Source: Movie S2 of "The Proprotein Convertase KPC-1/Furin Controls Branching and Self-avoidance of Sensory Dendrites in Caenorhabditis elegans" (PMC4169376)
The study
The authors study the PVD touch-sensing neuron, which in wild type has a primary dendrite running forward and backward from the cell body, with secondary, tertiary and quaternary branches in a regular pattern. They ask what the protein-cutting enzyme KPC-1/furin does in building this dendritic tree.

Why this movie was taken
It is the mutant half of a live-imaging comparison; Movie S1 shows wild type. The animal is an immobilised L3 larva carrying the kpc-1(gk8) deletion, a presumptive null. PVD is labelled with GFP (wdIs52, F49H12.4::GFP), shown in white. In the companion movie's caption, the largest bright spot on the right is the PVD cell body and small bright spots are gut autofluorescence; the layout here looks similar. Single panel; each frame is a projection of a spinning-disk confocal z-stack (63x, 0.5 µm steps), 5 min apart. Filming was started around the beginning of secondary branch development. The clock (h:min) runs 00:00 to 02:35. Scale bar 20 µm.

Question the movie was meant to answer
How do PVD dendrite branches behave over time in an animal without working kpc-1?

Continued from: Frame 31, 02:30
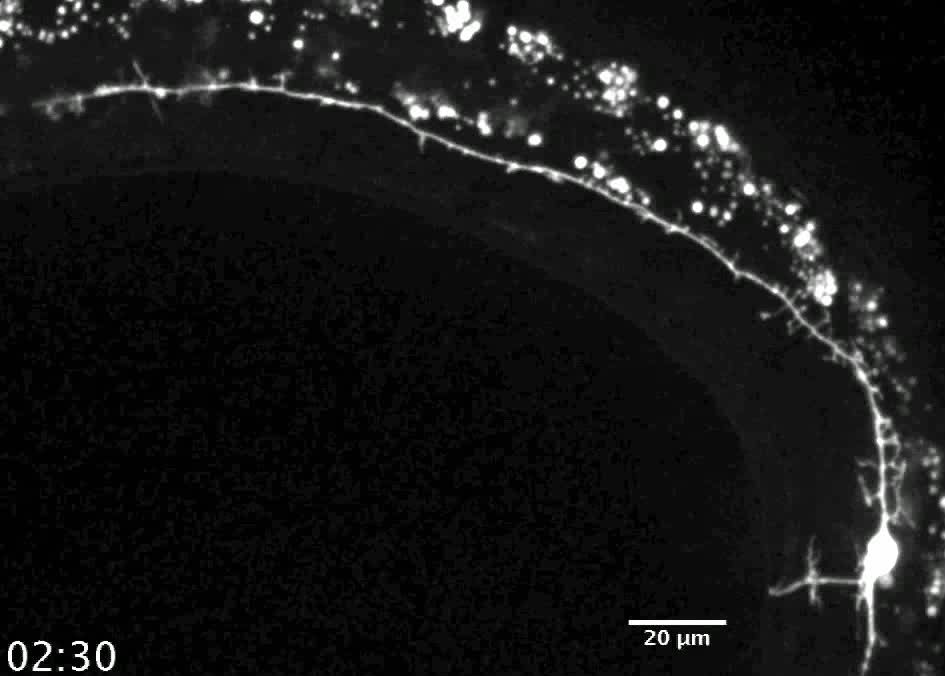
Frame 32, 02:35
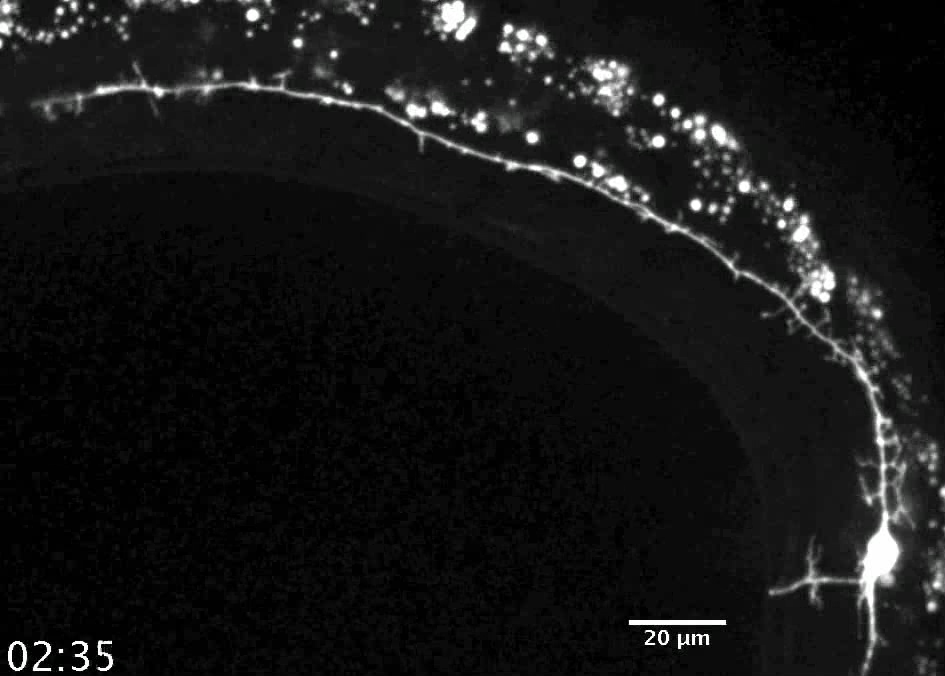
PVD ends the movie much as it was five minutes earlier, alive and lightly remodelling but still confined. The hooked branch keeps its reach and its tip looks less swollen, so that swelling was transient. The thin gut-facing spike opposite is clear again up to the granules, which have shifted slightly; its apparent shortening at 02:30 was therefore probably masking rather than withdrawal. The midway stub, distal pair, T-shaped branch, arch and looped twigs beside the cell body persist.

Over 2 h 35 min, this neuron without KPC-1 could start a spike, fork and turn branches, shorten and re-extend a tip, and keep many branches alive. Yet the branches that could be measured along the primary dendrite gained only about 1-2 µm at most and stayed within about 7 µm of it, with no regular row of outward secondaries. That points to a failure to escape the primary dendrite rather than to initiate or survive. Excess DMA-1, as other work suggests, could hold or turn tips there. This single mutant recording neither measures the receptor nor excludes a longer delay.

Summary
PVD builds its tree by sending secondary branches out from a primary dendrite to the muscle edge, where they turn. KPC-1, a secretory-pathway protease, is missing here. At 00:00 the neuron already has its primary dendrite and many branches 3-6 µm long, densest near the cell body. Nearly all the branches that can be followed are still there at 02:35, and those measured along the primary reach no more than about 7 µm. The distal process on the axon's side grows slowly from about 5 to 6.5 µm by 01:30, touches about 7 µm and ends near 6. Its gut-facing partner shortens by about 1 µm by 01:10 and re-extends to about 6.5 µm by 02:30. The midway stub persists at 3-4 µm; its dimming at 00:40 was probably a depth shift, because the hooked branch dimmed too. The hooked branch loses an arm of about 3 µm by about 01:00-01:10 but keeps its reach. A distal gut-facing stub forks from 01:00 and by 01:20 carries an arm along the primary. A small new spike appears by about 02:00. Other work finds that branches in this mutant stay trapped in a SAX-7-rich zone with too much DMA-1 (PMC4811766); this label cannot test that.

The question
Without KPC-1, PVD branches still start, extend by a micrometre or two, fork, turn and persist, but those leaving the primary do not move outward into open territory. The defect looks like failed escape, not failed initiation or collapse. Comparing 00:00 and 02:35 shows how little reach is gained; 01:00-01:20 shows a branch forking and turning about 4 µm from the primary. In wild-type Movie S1, secondaries already reach about 7-10 µm and carry tertiaries at 00:00, and quaternaries are added over the next 2 h 35 min. That neuron was therefore filmed at a more advanced arbor stage, so the pair is not shown to be matched in age. The movie answers clearly how branches behave in this animal, but only partly what losing KPC-1 does: it is one mutant without rescue, and a longer delay is not excluded. Published rescue supports trapping, because KPC-1 restored in early L3 let branches out (PMC4811766).

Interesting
1. Branches fork and turn parallel to the primary too close to it: the distal T-shaped branch at about 4 µm (01:00-01:20) and the arch at about 4.5 µm, already hooked at 00:00. They may be responding to skin cues around the seam cells as wild-type tips do at the tertiary line. Confidence is high for the shape and low for the cause. Image tagged DMA-1 and SAX-7 with PVD, and lower *dma-1* or *mnr-1* dosage in the mutant; excess MNR-1 is another proposed cause (PMC10546877).

2. Twigs beside the cell body form loops throughout, from 00:00. Tips may adhere near the primary, or self-avoidance may be weak, as in weaker *kpc-1* alleles. Confidence is high for the shape but low for contact. Test with super-resolution imaging.

3. The tuft on the sideways process opens from a compact cluster at 00:00 into separate twigs mainly by 00:40, its head-facing side growing from about 6 to 8 µm; later gains, to about 9 µm at 01:50 and 02:30, are reversible. It sits about 13 µm from the primary, roughly halfway to the body edge, much as the ventral tertiary line does in Movie S1. If the process is a secondary, one branch escaped and made tertiary-like twigs; if it is the axon, as its end near the body edge suggests, the twigs may be misplaced dendrites. Confidence in its identity is low. Use axonal and dendritic markers and follow the process to its end.

